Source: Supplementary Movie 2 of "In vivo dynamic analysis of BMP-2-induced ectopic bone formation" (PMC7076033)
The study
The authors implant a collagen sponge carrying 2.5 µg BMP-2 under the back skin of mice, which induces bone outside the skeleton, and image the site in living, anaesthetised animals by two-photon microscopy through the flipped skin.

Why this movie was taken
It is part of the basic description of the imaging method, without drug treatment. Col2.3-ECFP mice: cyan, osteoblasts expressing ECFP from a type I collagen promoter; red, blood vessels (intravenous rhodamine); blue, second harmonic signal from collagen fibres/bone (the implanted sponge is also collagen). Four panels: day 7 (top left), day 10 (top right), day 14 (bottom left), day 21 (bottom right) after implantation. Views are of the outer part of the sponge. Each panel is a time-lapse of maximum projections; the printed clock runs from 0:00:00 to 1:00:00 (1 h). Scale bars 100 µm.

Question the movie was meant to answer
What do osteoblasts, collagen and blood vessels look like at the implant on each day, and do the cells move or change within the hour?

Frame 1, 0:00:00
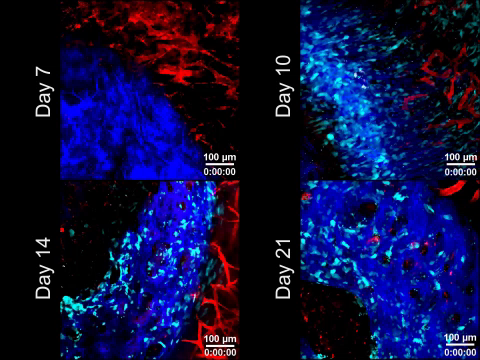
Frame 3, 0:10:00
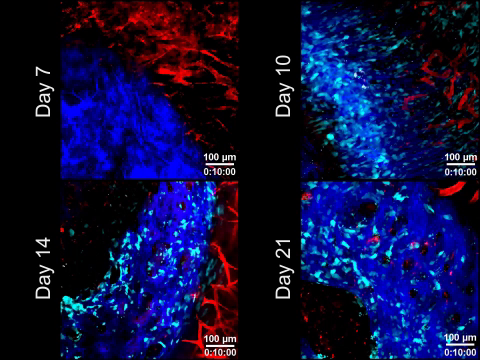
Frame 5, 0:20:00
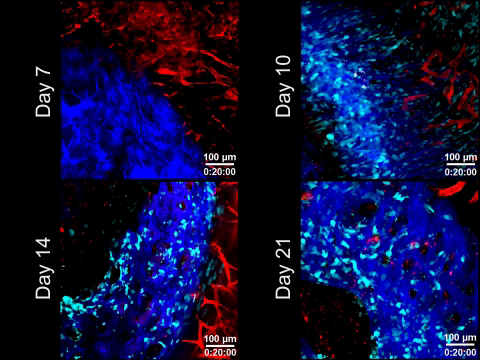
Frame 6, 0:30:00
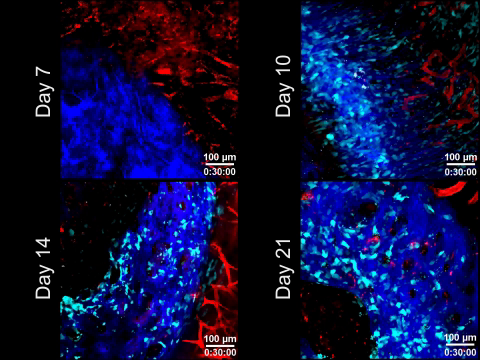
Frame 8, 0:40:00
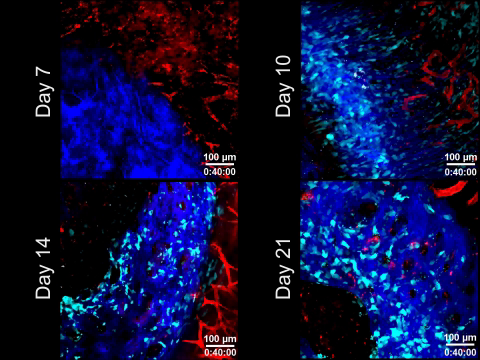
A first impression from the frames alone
Osteoblasts outside the day-10 band align across it, pointing toward the vessels. Spindle-shaped ECFP cells outside the dense band lie nearly parallel to one another and at a steep angle to the band, not along its surface as osteoblasts lining bone usually do. The order persists all hour without visible migration. Possible causes, all inferred, are guidance by collagen fibres, tissue tension, or a frozen trace of earlier inward migration from the vascular side. Cells along the day-14 and day-21 surfaces do not show the same order, so it may be a short-lived architecture of early ossification.

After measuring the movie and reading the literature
Early bone cells line up with collagen fibres
In one field ten days after a bone-inducing sponge is implanted, most spindle-shaped bone-forming cells just outside the dense cell band lie along the fresh collagen fibres and steeply across the band; the source paper already shows and measures this early order and its later loss.

What cannot be tested here comes first: the cause. The movie shows orientation, not what produces it, and it is one day-10 field.

In that field, osteoblasts between the dense band and the vessels are elongated and mostly parallel. Of 51 elongated objects 64-268 um from the band ridge, 42 lie more than 45 degrees from the band and 37 lie within 30 degrees of the collagen fibres. Eighteen segmentation settings put the mean cell axis 72-78 degrees from the band. The collagen signal measured away from the cells has nearly the same axis, 13 degrees. Drift is at most 0.2 pixel, and the order lasts through the hour, over about seven independent time points.

Several measurements limit this. Cells inside the band (14 of 28) and on its inner side (9 of 13) show no significant order. Among the outer vessels, cells turn to about 55 degrees, away from the weak fibre axis of 22 and near the loose vessel axis of 60. In the zone between, two vessel pieces lie roughly along the cells. My first draft said that vessels and cells differ in direction; that was wrong, and a vessel template is not excluded. The only other untreated day-10 field, in Movie 3, is not ordered. The PTH day-7 field is ordered, but oblique to its band.

The reader's contrast with later days is half right. Day 21 has no overall order. Day-14 rim cells are ordered, but along the surface: 22 of 25 within 30 degrees of it. 'Without visible migration' carries little weight, since the paper's mean speed would give about 2.4 um in an hour if its unit is a slip for um, below one pixel.

The source paper reports the finding. It says that day-10 spindle-shaped osteoblasts appear with fibres oriented to the centre of the sponge, enlarges this very field in Figure 1e, and plots fibre anisotropy and cell-fibre correlation by day over 8-10 images from 4-5 mice. Figure S4 shows it again, and PTH brings it to day 7. A review from the group repeats it. Work on aligned scaffolds shows that an imposed template can align cells and collagen. The authors propose scaffold anisotropy and vessels as causes; neither is tested here.

What remains unplotted is small: the rim cells of day 14 and the changed axis among the vessels, each from a single field. Verdict: real, and already reported and quantified.

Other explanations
1. Vessels as template (the authors' suggestion). My first draft said vessels did not share the cells' axis; measurement contradicts that. In the outer zone vessels run at 19 deg (R 0.55, only 2 pieces) with cells at 10 deg; farther out, vessels at 60 deg (R 0.26, 8 pieces) with cells at 55 deg. Cells more than 4 px from any vessel keep the axes (12 and 64 deg in frame 1), so it is not colour bleed alone. Not excluded, about 30% as a contributor; one field. 2. Tension or handling of the flipped skin: wrinkle or tilt alone under 5%, since Figs 1e, 3a, 3e and S4 show parallel day-10 fibres and cells in other images; real tension 30%, untested. 3. Frozen trace of inward migration: 20%, untested; the paper's mean day-10 speed of about 0.04 per min (printed mm, presumably um) gives about 2.4 um per hour, below one pixel, so absence of visible migration says nothing. 4. Sponge pores as template: 10%, untested; Methods place the fibres analysed outside the sponge. 5. Drift, scan or compression artefact: under 2%. Shares are not exclusive.

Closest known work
Nearest: PMC7076033, the source (opened): same finding, same field, quantified. PMC7604953 (opened), review by the same group: spindle osteoblasts and unidirectional correlated fibres early, later isotropic with osteoblasts spread over the surface. PMC6202397 (opened): rat bone defects, SHG, aligned pores align cells and collagen; designed template, no added growth factor. PMC8470614 (opened in passages): BMP-2 in uni- versus multidirectional collagen scaffolds, ectopic rat model; pore direction influenced osteogenesis; no live orientation in the passages read. PMC9051546, PMC8573409, PMC8079399: openings only. Left as new: only unplotted details (day-14 rim cells along the surface; different cell axis among the vessels), each from one field.

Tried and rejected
Withdrawn: my first-draft statement that vessels do not share the cells' direction (contradicted by), and its wrong distance for the R 0.67 zone. Rejected: drift or streaks; repeated frames as the source of persistence; cyan imprint in the SHG estimate. Not supported: a strict right angle to the local band everywhere, as the local normal runs from 53 to 19 deg along the band while SHG stays at 6-17 deg. No order in the band, on its inner side or in the Movie 3 untreated day-10 field.

